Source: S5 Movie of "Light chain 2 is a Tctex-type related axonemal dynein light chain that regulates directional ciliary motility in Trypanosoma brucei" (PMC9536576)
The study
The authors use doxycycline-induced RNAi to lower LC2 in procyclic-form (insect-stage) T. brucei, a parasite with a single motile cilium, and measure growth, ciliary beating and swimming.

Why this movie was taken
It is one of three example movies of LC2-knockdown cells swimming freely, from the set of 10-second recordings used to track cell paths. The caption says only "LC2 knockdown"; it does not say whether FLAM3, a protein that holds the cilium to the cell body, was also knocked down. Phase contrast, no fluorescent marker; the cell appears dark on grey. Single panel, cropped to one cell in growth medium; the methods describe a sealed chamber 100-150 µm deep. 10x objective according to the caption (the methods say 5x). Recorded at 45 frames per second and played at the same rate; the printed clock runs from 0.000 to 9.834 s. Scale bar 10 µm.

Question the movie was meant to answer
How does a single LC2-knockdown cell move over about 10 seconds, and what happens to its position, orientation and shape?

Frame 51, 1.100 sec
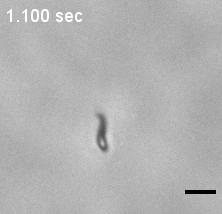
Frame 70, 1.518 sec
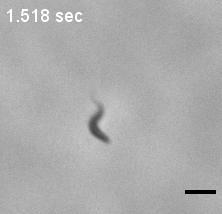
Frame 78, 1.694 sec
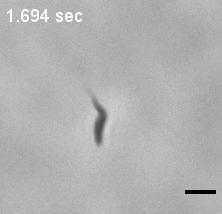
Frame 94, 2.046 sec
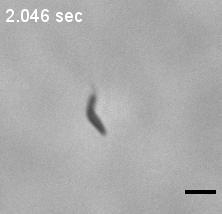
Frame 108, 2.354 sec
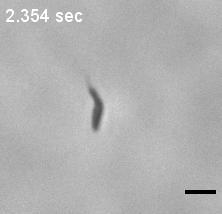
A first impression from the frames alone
Travel occurs only with tip-to-base wave trains; base-to-tip waves turn the cell on the spot. Seen: the centre advances about 9 µm during the tip-to-base train at about 1.1-2.5 s and about 4 µm during the second train at about 6.9-7.8 s. It stays within about 2 µm while bends move toward the tip at 3.26-3.43, 4.27-4.44, 8.25-8.58 and 9.64-9.83 s, although the rear arm then swings by roughly 35-120°. Established: tip-to-base waves normally drive forward swimming, and loss of the outer-arm protein LC1 is reported to leave a reverse beat and backward movement. Inference: this LC2-knockdown cell can still make the forward wave but does not sustain it, which differs from simple loss of the forward mode. It never makes a clear backward run despite repeated base-to-tip waves. Residual LC2 is a plausible cause, for example protein already built into an old cilium before induction, because axonemal proteins are often retained there during RNAi.

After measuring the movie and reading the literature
Parasite advances mainly when waves run tip-to-base
In one recorded trypanosome with less of one motor subunit, both forward runs came with waves travelling from the flagellum's tip to its base, and the cell went almost nowhere when bends stalled or ran the other way, which is the run-and-tumble behaviour already described for these cells.

What went against the claim comes first. This is one cell. The one other movie in which I could run the same test, S4, did not show slower travel with tipward waves (0 of 1), though that cell is blurred. No uninduced free swimmer, flow bead or high-speed record exists to test cause.

Trypanosomes normally swim thin end first, driven by waves starting at the flagellum's tip. The reader reported that this LC2-knockdown cell travels only in that mode and turns on the spot when waves run the other way.

Seen: the centre moved 9.2 µm in frames 51-115 and 4.6 µm in frames 315-356, and 0.1-1.0 µm in all four named base-to-tip intervals. Bends can be followed through consecutive frames in both directions. A kymograph direction index, checked on synthetic waves, is baseward in 2 of 2 runs (about -0.5, 11-12 Hz), clearly tipward in 2 of 4 reverse episodes (+0.81, +0.33) and weak in 2. Over the whole movie, 23 baseward windows had median speed 6.4 µm/s, 63 mixed windows 1.8 and 23 tipward windows 2.3; 0 of 99 circular shifts matched the difference.

'Only' is too strong. Reverse episodes last 0.2-0.3 s, and per unit time one reaches 5 µm/s, as fast as run 2. Most windows (63 of 109) are in neither clear mode: bends stall, the cell folds out of plane, or waves mix. Some 2.3 µm is covered before the first run. Run 2 may include uncurling. The turning angle was not measured.

The explanation is ordinary. The source paper uses this movie as its tumbler example and says LC2 stabilises the switch between tip-to-base propulsion and base-to-tip reorientation. Fig 6 and Fig 7 plot persistence classes and mode times, the latter for the FLAM3 background only. I did not open Figs 1-5 or two of the reviewer replies. Unmutated bloodstream T. brucei halt when forward beats stop, turn with reverse beats, and sustain backward swimming only under confinement (PMC3499580). Leishmania has the same two beats, including a wave that stalls and reverses (PMC7595685).

The missing backward run therefore needs no special account. Residual LC2 is plausible with mRNA at 53% but untested and not required. That LC2 loss makes this cell drop the forward wave is inferred from the paper's populations. Only the length of the stall (2 episodes, one cell) might be new; I give that 5%.

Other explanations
1. Temporal aliasing gives wrong directions. Against: about 4 frames per beat and bends followed through consecutive frames; reverse events take 8-15 frames. About 7% for this movie; not excluded in S4.
2. Centroid or focus artefact. For: run 2 begins from a folded, bright, out-of-focus shape, so uncurling may supply part of its 4.6 µm. About 25% as a contribution to run 2, about 5% as the whole story; it does not fit the 9 µm run, longer than half a cell and steady over 1.4 s.
3. Flow carried the cell. Against: movement is roughly along the cell axis and starts and stops with the wave train. No beads, so not excluded; about 4%.
4. Residual LC2 permits the forward wave. mRNA is 52.9% of wild type in LC2 KD cells, so plausible; but unmutated cells show both modes too, so not needed. Compatible with the main account; untested.
5. Surface attachment holds the cell. Against: it tips out of plane and drifts; about 4%.

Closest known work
Nearest: PMC9536576 (source, opened): same organism, gene and movie, same claim; not plotted there, as far as I read: travel per wave.
PMC3499580 (opened): bloodstream T. brucei; tip-to-base beats propel, interspersed base-to-tip beats change direction, alternation gives tumbling; persistent backward swimming only with mechanical resistance. Video S12 legend: halt when forward beats stop, a few reverse beats turn the cell, running resumes. Differs: life stage, no knockdown.
PMC7595685 (opened): Leishmania; symmetric tip-to-base for swimming, asymmetric base-to-tip to rotate the cell, about 20-25 versus 5 Hz; switching begins with a tip-to-base wave that stalls and reverses. Differs: species, no LC2.
PMC6002391, PMC4640498, PMC5110981: abstracts only.
Left as new: only a per-interval displacement count in one cell, not a new phenomenon.

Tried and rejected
Tests the claim needs but that could not be run: uninduced free swimmers (no movie), flow beads (none), high-speed record of this cell, per-cell LC2. Came out against: the direction-speed test in S4. Failed: S3 kymograph, and S9 was not reached in the same script; first centroid tracker on S3 and S7 could jump between cells, so their path numbers in a check are not used; bend-peak tracing too noisy for wave speeds; background registration sees only a fixed pattern and says nothing on flow. The reader's contrast with LC1 loss is weak: in open medium unmutated bloodstream cells also do not sustain backward swimming.

